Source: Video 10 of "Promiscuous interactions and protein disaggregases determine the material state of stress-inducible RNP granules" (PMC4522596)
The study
The authors use live fluorescence microscopy and biochemistry to study the properties and formation of P bodies and stress granules, two kinds of RNA-protein granule, in budding yeast and in human cells.

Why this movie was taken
It belongs to a set comparing a stress granule protein with misfolding-prone proteins in the same living yeast cells under different stresses; here the stress is removal of glucose from the medium. Green (left panel): Nrp1-GFP, a stress granule protein (labelled SG), expressed from its own genomic locus. Red (middle panel): mCherry-tagged mutant luciferase, a misfolding-prone protein expressed from a plasmid. Right panel: merge. The first frame is labelled "before, + glc" (with glucose); the last is labelled 120 min, "- glc" (without glucose). There are 9 frames. According to the general methods, images are wide-field, deconvolved maximum projections of 8-14 images. A scale bar is drawn, but its length is not stated for the movie (5 µm in the related figure).

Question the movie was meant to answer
How are Nrp1 and mutant luciferase distributed in the cells, and relative to each other, before and during glucose removal?

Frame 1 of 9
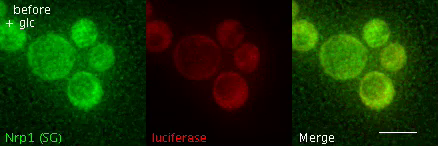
These budding yeast cells are growing with glucose, and neither protein has gathered into granules. Nrp1-GFP, an RNA-binding protein made from its own locus, fills the cytoplasm diffusely, with mild mottling but no discrete foci. This fits a cell that is translating actively: in other work, stress granules form when initiation stalls and mRNAs leave polysomes, exposing RNA that binds proteins such as Nrp1. Mutant luciferase, an unstable client that chaperones normally keep soluble or refold, is also diffuse, so protein quality control appears to be coping. Its level differs more from cell to cell than Nrp1's, probably because plasmid copy number varies. In the lowest cell both proteins are enriched in a peripheral band around a dimmer centre, most likely cytoplasm pressed around a large vacuole; the largest cell has a similar faint luciferase rim. Their overlap in the merge therefore means only a shared cytosol, not a shared assembly.

Removing glucose will separate two possibilities. Yeast starved of glucose rapidly shut down translation, and their ATP and cytosolic pH fall. Starvation does not unfold proteins directly as heat does, but in other work misfolded proteins gather as ATP runs low, because Hsp104 needs ATP to dissolve aggregates (PMC7568574), so luciferase may condense by its own route. If stress granules depend on misfolded protein, Nrp1 should appear on luciferase aggregates; if they assemble from stalled mRNPs, Nrp1 could form foci elsewhere.

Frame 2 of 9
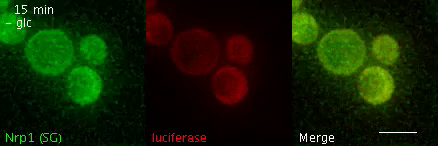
Fifteen minutes after losing glucose, one cell already seems to be losing control of its luciferase, while no cell has gathered Nrp1 into granules. The upper-left cell has a luciferase patch at its outer edge, about twice as bright as the rest of its cytoplasm, at a site that was even before. Nrp1 is raised there too, about 1.6-fold, so thicker cytoplasm may contribute, but luciferase stands out more and is probably starting to aggregate. The speed is plausible: in other work ATP falls about fivefold within ten minutes of severe glucose depletion, and aggregates grow in parallel (PMC7568574). The other cells keep luciferase diffuse, so their chaperones are still coping.

Nrp1-GFP remains spread through the cytoplasm everywhere, with no mottling clearly stronger than before. In other yeast work translation initiation collapses within minutes, and granules of stress granule proteins such as Pab1 and Pbp1 are seen after about ten minutes (PMC2848848), so Nrp1 is slow here, or its clusters are still too small to see; fine detail is also smoothed at this time point. The lowest cell's peripheral band is less distinct in both proteins, perhaps because its vacuole changed shape or the cell turned. One small neighbour is gone, probably dislodged during the medium change rather than lysed. The two possibilities remain unseparated.

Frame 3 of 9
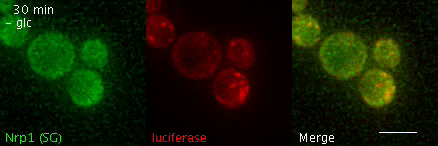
The cells are now losing their hold on mutant luciferase before they build visible stress granules. Between 15 and 30 minutes without glucose, luciferase condensed into several small foci in the lowest cell and a few in the small neighbour, many near the cell edge, while the upper-left cell's edge patch persisted as a cluster and was joined by further foci. Nrp1-GFP stayed diffuse. It is higher along some luciferase-rich edges, but in the lowest cell hardly more than before starvation, so at this stage the misfolding-prone protein gathers without recruiting discrete Nrp1 foci.

Starvation probably acts through energy: Hsp104, working with Hsp70, needs ATP to pull clients out of aggregates. In other work aggregates grew as ATP fell and formed even when the cytosol was held near neutral pH (PMC7568574), so acidification may not be needed. Foci are clearest in the lowest cell and the cell at the upper left, and only faint specks appear in the large, dim cell, which fits a dependence on luciferase concentration, although dim foci are also harder to detect. Whether these foci later seed or attract Nrp1 remains open.

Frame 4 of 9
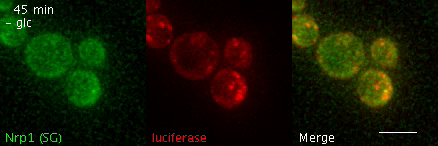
Luciferase aggregation is spreading and consolidating, still ahead of any clear stress granule assembly. The large, dim cell now has definite luciferase foci near its edge where there were only faint specks, and its small neighbour's foci are more distinct. Low luciferase content therefore seems to delay visible aggregation rather than prevent it. In the lowest cell, the elongated patches have become a few more compact, brighter clusters, probably because small aggregates meet and stick together or keep capturing soluble protein. Fifteen-minute gaps prevent tracking individual foci, and much luciferase remains diffuse.

Nrp1-GFP is still mostly dispersed. It looks slightly uneven in the lowest cell, with a faint brighter spot near the luciferase-rich side, where the merge shows some overlap. This could be early Nrp1 condensation, but it is too weak to separate from mottling or thicker cytoplasm there. Most luciferase foci lack a matching Nrp1 focus, so aggregation has not yet been enough to gather Nrp1 strongly.

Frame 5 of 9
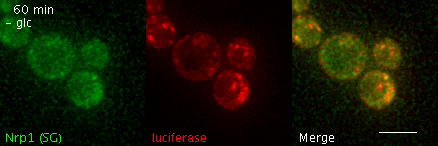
After an hour without glucose, the cells are still moving luciferase into aggregates, while Nrp1 shows at most the first hints of condensation. The small neighbour and the upper-left cell now have brighter, more distinct luciferase foci, and the lowest cell keeps its large clusters. Persistent clusters that brighten suggest that aggregation is outpacing chaperone-driven disassembly, probably because ATP-dependent refolding is weakened.

In the lowest cell, Nrp1-GFP has become less even, with a faint spot near the upper edge that coincides with a luciferase focus. The tentative bright spot from 45 minutes is not clearly retained, so I would not count it as a stable granule. Nrp1 and luciferase are both stronger along the same side of this cell, probably where cytoplasm is thicker beside a vacuole, so some overlap could come from shared volume, especially in a projection. The inner luciferase cluster remains poor in Nrp1, which argues against aggregates automatically recruiting it.

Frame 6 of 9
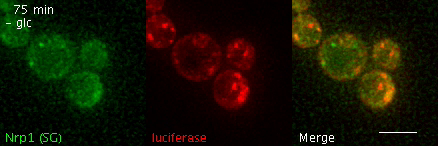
The large cell has now begun to assemble Nrp1 into what look like the first discrete stress granules: two compact Nrp1-GFP foci, each more than twice as bright as its diffuse pool, with a weaker one near its upper-right edge. The inner of the two lies where luciferase is no higher than around it, so Nrp1 can condense at a separate site. The one at the left edge partly overlaps a small luciferase focus on the rim, so contact there is possible. This cell has the dimmest luciferase, while the lowest cell, with the heaviest aggregate load, still has mostly dispersed Nrp1. That is hard to reconcile with luciferase aggregates being the main seeds, although one cell is thin evidence. Stalled mRNPs probably supply the RNA scaffold, with falling energy or pH slowly favouring their assembly.

Luciferase clusters persist in all the cells and the upper-left cell's stay bright, consistent with little clearance. Nrp1 is also raised, without a sharp focus, over the luciferase band along the lowest cell's edge and over the upper-left cell's largest cluster. The lowest cell's spot that overlapped luciferase at 60 minutes is no longer evident, so it is at best unsteady.

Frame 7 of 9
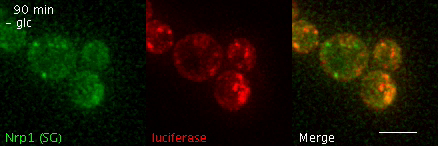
The large cell is extending its Nrp1 assembly. Compact foci now sit at its upper-left edge and lower edge, both Nrp1-dominated in the merge, with weaker ones near the top. The weak upper-right spot keeps its 75-minute position, but the brighter ones do not: the upper-left focus lies about a seventh of a cell diameter further out than the earlier inner one, and the lower focus is about a third of a diameter from the left-edge focus, which is gone. This cell's luciferase foci keep their arrangement, so the cell has not rotated. Nrp1 granules therefore move or turn over while luciferase deposits are comparatively fixed. In other work glucose starvation strongly confines mRNPs (PMC4811765), so dissolution at the left edge and new assembly below is as likely as a long journey; fifteen-minute gaps cannot tell.

Luciferase clusters also persist in the upper-left cell and the small neighbour, suggesting little net clearance. In the lowest cell, Nrp1 is uneven and enriched on the luciferase-rich side, but broadly rather than in matching compact foci; thicker cytoplasm could explain that overlap. Near the top of the large cell, some of the weaker Nrp1 spots overlap a luciferase patch, so local contact there remains possible.

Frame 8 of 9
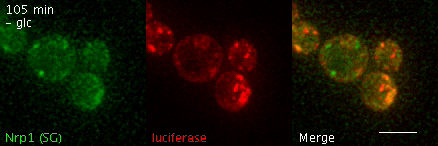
The large cell is now maintaining its Nrp1 granules. The foci at its upper-left and lower edges persist close to their 90-minute positions, and of the weaker spots near the top the upper-right one has stayed in place and become clearer, while those over the luciferase patch have faded. Its granule may be growing by taking in mRNPs from the pool or from those neighbours, though the gap between frames hides which. Having stayed at one site since 75 minutes as a weak spot, it suggests that small Nrp1 assemblies can be anchored while others come and go.

All three foci remain Nrp1-dominated in the merge, including the upper-right one beside the luciferase patch, which weakens the case for mixing there. Luciferase aggregates persist in every cell, so net clearance is still not evident. The other cells behave differently: in the upper-left cell Nrp1 is about twice its typical level over the largest luciferase cluster, with a similar shape, and in the lowest cell it is enriched along the luciferase-rich edge. Other bright luciferase clusters, such as the lowest cell's inner one, have little Nrp1, so leakage between the two signals does not explain the overlap. Thicker cytoplasm at these edges might, but partial mixing is possible.

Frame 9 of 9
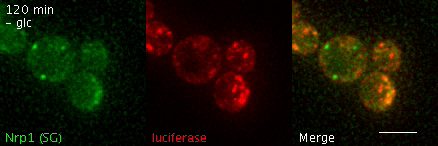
After two hours without glucose, the large cell's Nrp1 granules have gained signal in place. The same three foci remain near the cell periphery, and the upper-left one in particular is brighter while the diffuse pool is no brighter, so stalled mRNPs probably keep joining; the granules are too near the resolution limit to say whether they round up. All three still lack matching luciferase foci, and this cell's luciferase patches stay where they were, so here the two proteins occupy separate, coexisting assemblies.

In the lowest cell, Nrp1 is sharper along the luciferase-rich edge and overlaps the clusters there, including one at the upper edge where a spot was seen at 60 minutes, while the inner cluster remains Nrp1-poor. Nrp1 on that edge is now about 2.5 times the opposite side, against 1.7 before starvation. Vacuoles swell in starved yeast (PMC4811765) and could squeeze cytoplasm into this edge, but partial mixing cannot be excluded. The upper-left cell shows similar overlap at its edge clusters.

Across the movie, luciferase aggregated from 15 to 30 minutes in cells without visible Nrp1 granules, and compact Nrp1 foci appeared clearly only from 75 minutes, in one cell. That favours distinct assembly routes under starvation, probably protein instability versus stalled mRNPs, though the movie does not measure translation, ATP or pH.

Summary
Yeast keep both proteins dispersed while glucose is present: chaperones probably hold the unstable luciferase soluble, and most mRNA is presumably in polysomes. At 15 minutes the upper-left cell already had one luciferase patch at its edge. By 30 minutes luciferase had gathered into small foci in the three brighter cells, many near the cell edge, and by 45 minutes in the large, dim cell too. These brightened and clustered through 60 to 75 minutes and persisted to 120 minutes, with no evident net clearance. Falling ATP, which in other work drives aggregation in starved yeast even without acidification (PMC7568574), is the likely cause.

Nrp1 condensed later and in fewer cells. Compact Nrp1 foci first appeared clearly at 75 minutes, in the large cell. By 90 minutes bright foci sat at different sites, at the upper-left and lower edges, and lasted to 120 minutes; a weak upper-right spot held its place from 75 minutes and became clearer. Stalled mRNPs probably supply their RNA scaffold. Other cells kept Nrp1 mostly diffuse, but raised over luciferase clusters at the edges of the lowest and upper-left cells.

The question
Before glucose removal both proteins are diffuse, so their overlap shows only a shared cytoplasm (frame 1). During starvation luciferase foci form without discrete Nrp1 counterparts (frame 3), then the large cell forms Nrp1 foci without luciferase counterparts (frames 7 to 9, best in frame 9); of its first two, one partly overlapped a luciferase spot (frame 6). The movie answers clearly for that cell, but only partly overall. Just one cell made convincing Nrp1 granules, and Nrp1 overlaps luciferase at the edges of the lowest and upper-left cells (frames 8 and 9). Equally bright inner luciferase clusters lack Nrp1, so signal leakage is not the reason, but thicker cytoplasm or projection could be. The movie shows separation in one cell, not its cause.

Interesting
1. Luciferase aggregated at least 30 minutes before clear Nrp1 foci in any cell, and at least 15 minutes before them in the cell that made them. Visible aggregates are evidently not sufficient to trigger granules promptly. I am confident of the order in these cells, less so of its generality. Time many cells, with and without luciferase, alongside polysome profiles.

2. The cell with the dimmest luciferase made the clearest Nrp1 granules, while the most heavily loaded cell did not. Aggregates might compete for chaperones or other factors, or cell age and size may matter. This is weak evidence: in another starvation study only about a quarter of cells had Nrp1 foci (PMC7568574), so one cell in four could be chance. Titrate luciferase expression and score Nrp1 granules per cell.

3. Diffuse Nrp1-GFP fell to about half by 105 minutes, then levelled, while luciferase-mCherry did not dim. A companion movie of already starved Nrp1-GFP cells lost about as much within 12 minutes of repeated imaging, which points to bleaching, although those cells were treated with digitonin and could leak. Acidification quenching GFP, Nrp1 loss or display scaling could contribute. I am fairly sure of the dimming, less so of its cause. Use unstarved bleaching controls, a ratiometric pH sensor and Nrp1 immunoblots.

